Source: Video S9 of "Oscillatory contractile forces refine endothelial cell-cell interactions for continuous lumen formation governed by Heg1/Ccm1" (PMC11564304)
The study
The authors film endothelial cells in living, anaesthetised zebrafish embryos while neighbouring sprouts join to form the dorsal longitudinal anastomotic vessel (DLAV). They ask how the actomyosin cytoskeleton and the genes heg1, krit1 (ccm1) and rasip1 affect cell-cell junctions and lumen formation.

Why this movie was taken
It follows the Heg1 protein itself in a wild-type embryo, imaged from 32 hours post-fertilization by confocal microscopy (40x water immersion objective). Green is Heg1-GFP, a transmembrane protein with GFP inserted in its extracellular domain, expressed in endothelial cells through Gal4/UAS. Red is mRuby2-UCHD, a reporter of the actin cytoskeleton. Three panels show the same field: merge (left), red alone (middle), green alone (right). The printed clock runs from 06:12 to 62:40, read as minutes:seconds, over 78 frames, about 44 s apart. No scale bar is visible.

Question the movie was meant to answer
Where is Heg1-GFP in these cells over time, and does its distribution bear any relation to changes in the shape of the cell-cell junctions?

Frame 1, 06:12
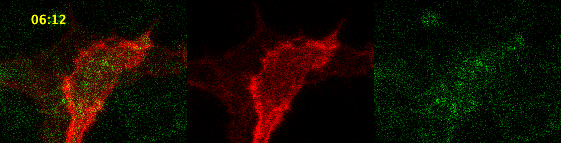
Endothelial cells at the top of an intersegmental sprout are joining their neighbours to build the DLAV. A brightly labelled cell (or cell group) rises from the ventral side as a stalk and widens into a triangle. It overlaps a dimmer endothelial territory that has its own stalk alongside and an arm extending along the vessel on either side. Thin actin protrusions still point dorsally from both, as expected of cells not long past tip-cell behaviour. From other work, cells meeting here form a ring of adherens junction around a shared apical patch (PMC11550478), and actin-rich junctional protrusions elongate that ring (PMC6119192). Heg1 is a transmembrane protein whose cytoplasmic tail binds Krit1 and, separately, Rasip1; in cultured endothelium it brings Rasip1 to junctions, where Rasip1 restrains ROCK (PMC4733052). The movie asks whether Heg1 gathers at junctions as they change shape.

At this point, UCHD shows F-actin concentrated in an uneven, scalloped band around the triangle, thickest in a few patches, with a weaker mesh inside. This band probably includes the junctional ring, but without a junction marker it could also be free cell cortex. Heg1-GFP is faint, with a few brighter spots, and spread across the triangle's interior and into the base of the dorsal filopodium, with no clear line along the actin band. One frame cannot show whether it sits on apical membrane, elsewhere on the surface or in vesicles.

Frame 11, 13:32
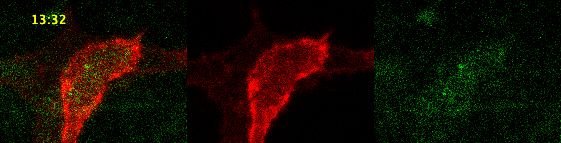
The brightly labelled endothelial cell (or cell group) shifts from probing its surroundings to pulling in its edge. Until about 09:52 its margin throws out short spikes and small ruffles, and the main dorsal filopodium first lengthens. From about 11:20 the ruffles are resorbed, and by 13:32 the filopodium is a stub. UCHD now outlines a smoother contour, with F-actin thickened in patches on both flanks and around the rounded dorsal end, where the ventral flank has become more concave. Falling protrusive activity with cortical actomyosin tension would explain this, although myosin is not labelled. Because spikes and ruffles arise directly from this band, at least part of it is probably free cell edge rather than junction.

Heg1-GFP remains mostly diffuse and is weakest along the actin band, strongest well inside it. It also followed the filopodium while that was extended, suggesting that some lies on non-apical membrane. Two brighter Heg1 spots stand clear of noise: one in the middle of the triangle, in most frames from 08:24, and one nearer the stalk from about 09:08. Both lie far from the edge, so they are more likely vesicles or clusters on an apical surface than junctional Heg1.

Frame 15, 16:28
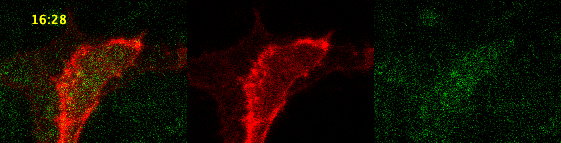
The bright endothelial cell (or cell group) resumes protrusion, but mainly along one flank, so the quiet, smooth phase noted at 13:32 was a pause rather than a lasting switch to retraction. UCHD shows that flank still fairly smooth until about 15:00. By 15:44 it is roughening, and by 16:28 it carries short spikes and small loops of F-actin. These extend over the dimmer cell's territory, so they may be crawling on a neighbour, like the junction-based protrusions known from other DLAV work (PMC6119192). Without a junction marker, ordinary ruffling is equally possible. The opposite, ventral flank thins and loses most of its actin patches, while the dorsal end tapers and F-actin gathers at the base of its persistent short filopodium, most strongly at 15:44. Actin is probably being redistributed locally, with a little drawn to that tip.

Heg1-GFP stays mostly diffuse and does not line the newly active flank. Its mid-triangle spot persists and moves toward that flank, still well inside the edge at 16:28; the spot nearer the stalk also remains. A bright dot at the filopodium base at 14:16 fades within a frame or two, so it could be a passing vesicle or cluster.

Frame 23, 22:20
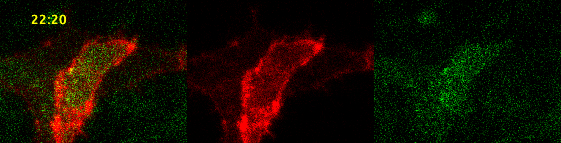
The bright endothelial cell (or cell group) draws its roughened flank taut, then shifts its actin activity ventrally toward the stalk. By 17:12 UCHD shows the flank's spikes and loops giving way to a dense F-actin patch at one corner. Through 19:24-20:08 the margin runs nearly straight between corners, as expected if actomyosin tension pulls on anchored points, which are probably adhesions to the neighbour. By 22:20 that corner has rounded off and a small inward bend lies just dorsal to it, suggesting that tension was redistributed or the anchor let go.

From about 20:08 F-actin builds across the stalk, which widens and puts out short spikes by 21:36. The brighter actin now nearly closes the outline ventrally. This fits a junctional ring better than before, though cortex in a thickening stalk would look similar.

Heg1-GFP stays inside this outline and falls to about 30% of its dorsal level where the stalk actin is dense, as an enclosed apical patch would. It does not gather at the tensed corner or along the band. However, the flank closes in on its persistent spot, and by 22:20 that spot lies just inside the new bend, the first sign that Heg1 and a contour change might coincide.

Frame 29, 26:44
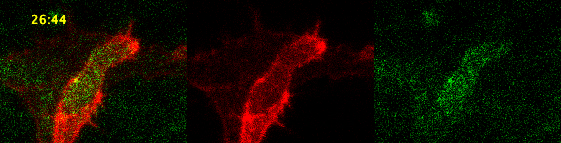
The bright endothelial cell (or cell group) narrows its dorsal part into a neck, leaving a blunt, actin-rich head above and an oval domain above the stalk. The dorsal part slims gradually, and by 26:00 UCHD shows a distinct waist. The head squares off at about 24:32, then extends a new spike, while the outer flank near the stalk grows its own thin protrusion from 25:16. Inward pulling by actomyosin is one likely cause of the waist, but the cell could also be stretching or shifting out of the focal plane.

By 26:00-26:44 F-actin forms a clearer band across the stalk, closing the oval ventrally. Heg1-GFP is concentrated inside the oval and drops to roughly a third or less of that level beyond the band, although the stalk is sharply in focus in the actin channel. This shared border strengthens the case for a junctional ring around an apical patch, without proving it or showing a lumen.

Heg1 also narrows with the outline. Its brighter spot stays at the bend of the flank facing the dimmer cell throughout, most distinctly at 23:48, 25:16 and 26:44, usually beside denser actin. This repeats the position seen at 22:20 and supports local enrichment near the band, though a lingering vesicle would look similar.

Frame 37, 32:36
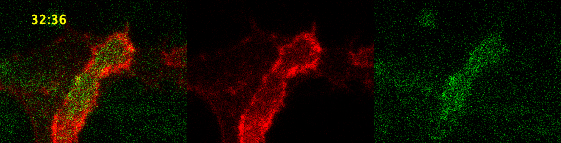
The bright endothelial cell (or cell group) dismantles the actin bar across its stalk and smooths its outer flank, while its waist sharpens. UCHD still shows the bar at 27:28, but by 28:56 it has dispersed into a broad mesh. After a partial return at 30:24, the two flanks run nearly parallel into the stalk by 32:36. A cortical actin pulse would explain the bar itself, but Heg1-GFP still stops near the same level while the bar is dispersed, at about a fifth of its dorsal level in the stalk. A membrane boundary therefore probably outlasts the actin bar, which keeps the junctional-ring reading alive. From 31:52 Heg1 reaches somewhat farther into the stalk. The outer flank's spikes are mostly gone by then, and from about 30:24 F-actin builds along the neck and the head's ventral edge as the head broadens, perhaps local actomyosin tension.

Heg1 is densest in the neck, which reaches its narrowest at about 31:08, roughly half its width at 26:44. The total across the neck hardly changes, so narrowing appears to concentrate Heg1 already there rather than recruit more. Two brighter spots remain on the flank facing the dimmer cell, one at its actin-rich bend at 30:24; at 31:52 another appears at the waist.

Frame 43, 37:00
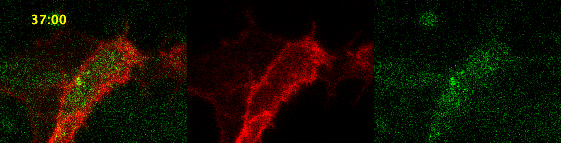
The bright endothelial cell (or cell group) undoes its waist and reaches toward the neighbour beyond its head. UCHD shows F-actin first condensing into a dense patch where the head overhangs the neck (33:20-34:48). The patch then spreads along that flank as the notch fills, leaving one broad domain by 36:16-37:00. The patch could have been a contractile focus that relaxed, or actin assembly pushing the edge outward; the filling notch favours the latter, but without myosin this is a guess. In another wild-type embryo of this study, a VE-cadherin-labelled ring with a similar waist also opens into a broad triangle, so a junction could be widening here too. The head sharpens from 34:04 and broadens into a ruffled protrusion toward the neighbour, whose own actin-rich edge also becomes more active, though a new junction is not shown. Actin arches across the stalk again by 37:00, consistent with recurring pulses.

Heg1-GFP thins out where the waist widens and does not gather at the dense actin patch. Its cluster on the flank facing the dimmer cell stays in place throughout, overlapping an actin spot at 34:04 and lying near a bend at 35:32. This persistence makes noise unlikely and supports local enrichment, perhaps at a junction, though a tethered vesicle remains possible.

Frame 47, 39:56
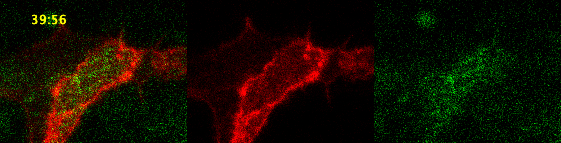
The bright endothelial cell (or cell group) kinks the flank facing the dimmer cell, then partly eases it. By 37:44 UCHD shows this flank bulging below a notch, with F-actin running inward to a dense spot. The spot peaks at 38:28 and disperses by 39:12, and by 39:56 the notch is shallower but still a step, leaving actin at the bulge's outer corner. A brief contractile focus pulling on an anchored junction would explain this, though local protrusion beside a fixed point would too. ZO1-labelled junctions in another wild-type embryo of this study form similar zigzags that straighten.

Heg1-GFP's persistent cluster lies at this notch, overlapping the actin spot at 37:44-38:28 and remaining as the spot disperses. Because the cluster was already there before the notch deepened, arrival of Heg1 did not follow the bend. This is the best link so far between Heg1 and a bending contour, but not evidence that Heg1 causes the bend.

The opposite flank loses its scallops and becomes taut by 39:12-39:56, running into a renewed actin bar across the stalk while the stalk's outer edge branches away. That geometry supports the junctional-ring reading, since free cortex should follow the outer edge.

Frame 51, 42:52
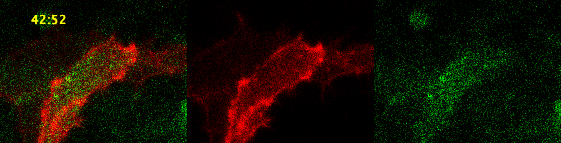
The bright endothelial cell (or cell group) holds a bend in the flank facing the dimmer cell while moving its actin activity toward its two ends. UCHD outlines a persistent step at the old notch. A fixed adhesion or a stable junctional corner would explain this.

Heg1-GFP's cluster stays at the inner corner of that step throughout, most clearly at 42:08, and keeps its place as the tissue drifts. This favours an anchored membrane pool or a tethered vesicle over a passing one. It remains a small spot, with a weaker companion nearer the stalk, in otherwise diffuse Heg1, and actin there is not consistently strongest.

By 42:08-42:52 F-actin thins along the middle of the opposite flank and gathers at the head corner nearest the neighbour, where the edge between it and the shortened dorsal filopodium turns concave, suggesting local tension. In the stalk, the bar tilts lengthwise and merges into denser actin, while the outer edge extends short spikes beyond it. That separation still fits a junction inside a protruding free edge.

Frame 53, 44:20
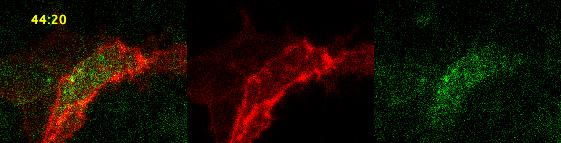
The bright endothelial cell (or cell group) pushes its head corner toward the neighbouring arm while its opposite flank firms into a continuous actin cable. UCHD shows the corner blunt and actin-rich at 43:36, then drawn into a tapered tip against the neighbour by 44:20, with small ruffles ventral to it. Part of this displacement is tissue drift, but the tip advances beyond it. Local actin assembly probably drives it, though pulling through an adhesion could also sharpen it; a new junction is not shown.

The flank's thinned middle refills with F-actin, and by 44:20 the line runs unbroken into the stalk, inside the separate outer edge. This strengthens the junctional-ring reading.

Heg1-GFP fills the region within this line more distinctly by 44:20, but does not trace the cable or collect at the advancing tip. Its cluster blurs into a faint strip at 43:36, then reappears beside the step. A small focal shift could explain some of this sharpening, so it need not mean more Heg1.

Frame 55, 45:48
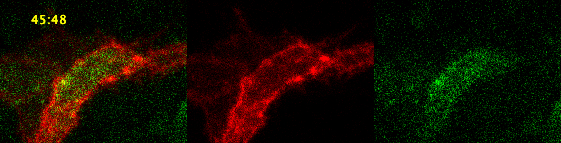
The bright endothelial cell (or cell group) takes apart the actin cable in its stalk and breaks up the cable along the flank opposite the dimmer cell. UCHD shows the stalk line fragmenting by 45:04 and merging into a broad mesh by 45:48, while that flank separates into discrete F-actin patches toward the head corner. A drop in tension or local actin turnover could do this. The cable was therefore short-lived, but Heg1-GFP still fades to about a third of its dorsal level beyond where it ran. As at 28:56, a junction or membrane boundary probably persists without a continuous actin line.

At the step facing the dimmer cell, F-actin condenses at 45:04, then extends along the flank toward the stalk. Heg1's cluster stays there, stretched along the contour at 45:04 and compact again by 45:48, partly overlapping actin. This elongation favours a membrane or junctional pool over a single vesicle, though several vesicles would look similar. The remaining Heg1 stays diffuse and does not follow the new actin patches.

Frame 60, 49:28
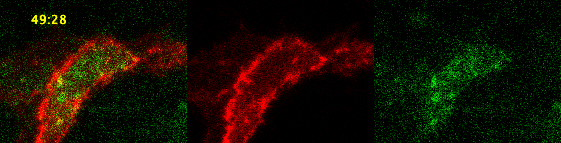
The bright endothelial cell (or cell group) sharpens the step facing the dimmer cell, then smooths it out. UCHD condenses there at 46:32, and the step becomes a small angular hook by 47:16. By 48:44 the flank runs nearly straight, and by 49:28 F-actin has thickened along it, with a dense patch where the step had been. Tension pulling out the slack would explain this, as would actin assembly filling the notch. The head corner tapers again to a point against the neighbour by 47:16 and holds, consistent with an adhesion there.

Across the stalk, F-actin arches again at 47:16-48:00, then tilts and disperses by 49:28, another short-lived pulse.

Heg1-GFP crosses its earlier ventral limit: from 48:00, while the arch is still present, it extends into the stalk at about half its dorsal level, against about a third before. An apical domain lengthening ventrally would explain this, though Heg1 spreading on other stalk membrane would too. Its cluster is strongest at 46:32 and weaker at 47:16-48:00, but does not leave the old step; by 49:28 further spots trail from it into the stalk, just inside the actin. Heg1 still does not outline the whole band.

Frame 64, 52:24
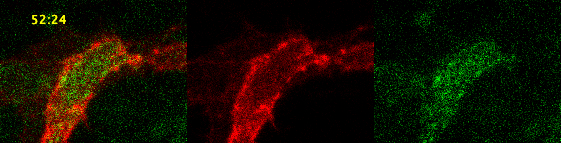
The bright endothelial cell (or cell group) kinks the flank facing the dimmer cell once more, then pulls it taut, while its contact with the neighbouring arm narrows into a short bridge. UCHD shows a dense F-actin focus at the renewed notch at 50:56, then a smooth, continuous line by 51:40. This repeats the 37:44-39:12 sequence at the same site, as expected of pulsed contraction at an adhesion.

Heg1-GFP's cluster, present there throughout, becomes its most compact at 50:12, before the focus is densest, and overlaps the focus at 50:56. As the focus disperses it weakens only moderately: it is still distinct at 51:40 and is drawn out along the straight flank by 52:24. Heg1 thus outlasts this actin pulse, as it did at 39:12, which strengthens the association with the site without establishing cause. Heg1 also keeps its new extension down the stalk.

The opposite flank forms a thin cable at 50:56, which breaks up by 52:24 as actin gathers at a bend near the stalk and a spike emerges. By then, the head rounds behind the actin-rich bridge, probably held by adhesion; Heg1 extends into it at about half its level in the body.

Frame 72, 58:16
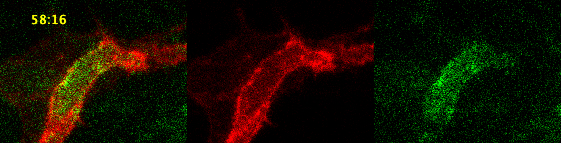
The bright endothelial cell (or cell group) broadens its link with the neighbouring arm and draws its body into a slimmer, smoother arc. UCHD shows the bridge thickening around dense F-actin foci from 54:36. The actin edge that closed off the rounded head fades, so by 58:16 head and bridge are continuous. The narrow bridge was therefore not giving way, and adhesion there is probably being reinforced, though no junction or lumen is shown. On the flank opposite the dimmer cell, separate actin patches at 53:08 give way to a continuous line by 54:36 that largely persists, consistent with renewed cortical tension. The head's dorsal corner gathers F-actin and a spike by 57:32.

Heg1-GFP's cluster peaks at 54:36-56:04 at the inner corner of a step facing the dimmer cell, without an equally strong actin focus. As this flank straightens, Heg1 spreads into a short strip along it by 57:32-58:16. Heg1 thus tracks this bend better than actin density, which favours a junctional or membrane pool; cause remains unproven, and clustered vesicles are still possible.

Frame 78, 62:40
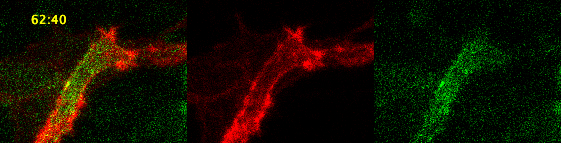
The bright endothelial cell (or cell group) slims further while its actin activity moves to its ends and its outer stalk edge. UCHD shows the dorsal corner growing from a single point into a forked, actin-rich tuft from 60:28 onward, while the stalk edge opposite the dimmer cell becomes scalloped from 61:12. The bridge's F-actin stays dense until 61:12, then shrinks to two foci by 62:40, although the link itself persists; that would fit a contact that is settling. Near the bridge a faint margin lies outside the bright cell's curved actin line. It matches the level of the dimmer territory's arm, so it is probably the edge of an overlapping dimmer cell, and the bright line is then cell edge or junction lying on that neighbour.

Heg1-GFP narrows with the cell into a strip reaching down the stalk, now at about three-quarters of its dorsal level there. The bridge carries only about a quarter of the body's Heg1. The cluster persists on the flank facing the dimmer cell, clearest at 59:44 and 61:12, and overlaps a small actin spot at 62:40, although that flank is now only gently bent. Heg1 therefore marks a lasting site of remodelling rather than strictly the bend. The movie ends with correlation, not cause, and shows no lumen.

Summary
Endothelial cells build the DLAV by joining sprouts, and actomyosin and actin protrusions are known from other work to reshape their junctions (PMC6119192, PMC11550478). Here the brightly labelled cell, or cell group, overlaps a dimmer neighbour and changes from a broad triangle with dorsal filopodia (06:12) to a slim strip linked to the next arm (62:40). Along the way UCHD shows alternating protrusion and smoothing of the F-actin-rich margin, a waist that forms by 26:00 and fills by 37:00, and repeated kinking and easing of the flank facing the dimmer cell (37:44-39:56, 45:04-51:40). Actin bars also come and go across the stalk. The contact with the next arm tapers to a point by 49:28, narrows to a bridge by 52:24, then thickens and persists. Pulsed actomyosin tension at adhesions probably drives much of this, but myosin is not labelled. Heg1-GFP stays mostly diffuse inside the actin outline. Its level above background about doubles while UCHD stays level, through continued expression, delivery or a change in focus, and from 48:00 it reaches farther down the stalk. No lumen is shown.

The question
The movie answers this partly. Most Heg1-GFP fills the area inside the actin band, is weakest at the margin, and drops to about 20-30% of its dorsal level in the actin-dense stalk at 19:24-31:52, even while the actin bar is dispersed. That fits an enclosed apical patch with its own border, though Heg1 in early filopodia shows that some lies elsewhere. Heg1 relates to shape in two ways. As the waist narrows to half its width (26:44-31:08), Heg1 becomes denser there with little change in total, so it is concentrated rather than recruited. Second, one cluster, probably the spot that moved in from the triangle's middle, stays on the flank facing the dimmer cell from 22:20 to the end, usually inside an inward bend. It overlaps dense actin at 37:44-38:28 and 50:56 and outlasts it both times. Its contrast is weakly related to depth of the bend and not to local actin, and it remains when the flank is nearly straight (52:24, 62:40). With no junction marker and one cell, neither junctional location nor cause is established.

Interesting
First, F-actin bars form and disperse across the stalk (about 26:44, 30:24, 37:00, 47:16), yet Heg1 keeps its ventral limit through some of these changes (28:56, 45:48). The bars could be contraction pulses along a lasting junction, or junctions moving through focus. I am confident they recur, but not of their nature or of a regular period. Imaging myosin and VE-cadherin in full z-stacks, with brief ROCK inhibition, would test this.

Second, Heg1-GFP is not enriched at the actin-rich contact with the next arm: about half the body's level at 52:24-53:08, then about a quarter. That arm shows no Heg1-GFP above background, so it may express no transgene, leaving only one side of the contact visible. Heg1 could also be recruited later or excluded from this contact. My confidence is moderate. Longer imaging of endogenously tagged Heg1 with a junction marker would help.

Third, the persistent Heg1-GFP cluster is sometimes compact and sometimes a strip or string of spots (45:04, 49:28, 57:32). Its early travel through the interior suits a vesicle or a mobile apical cluster; its later fixed place and stretching suit an anchored membrane pool. I am unsure which. Because GFP is extracellular, anti-GFP labelling without permeabilization could detect accessible surface protein, though a sealed apical pocket might block it. FRAP and endosome markers would complement this.

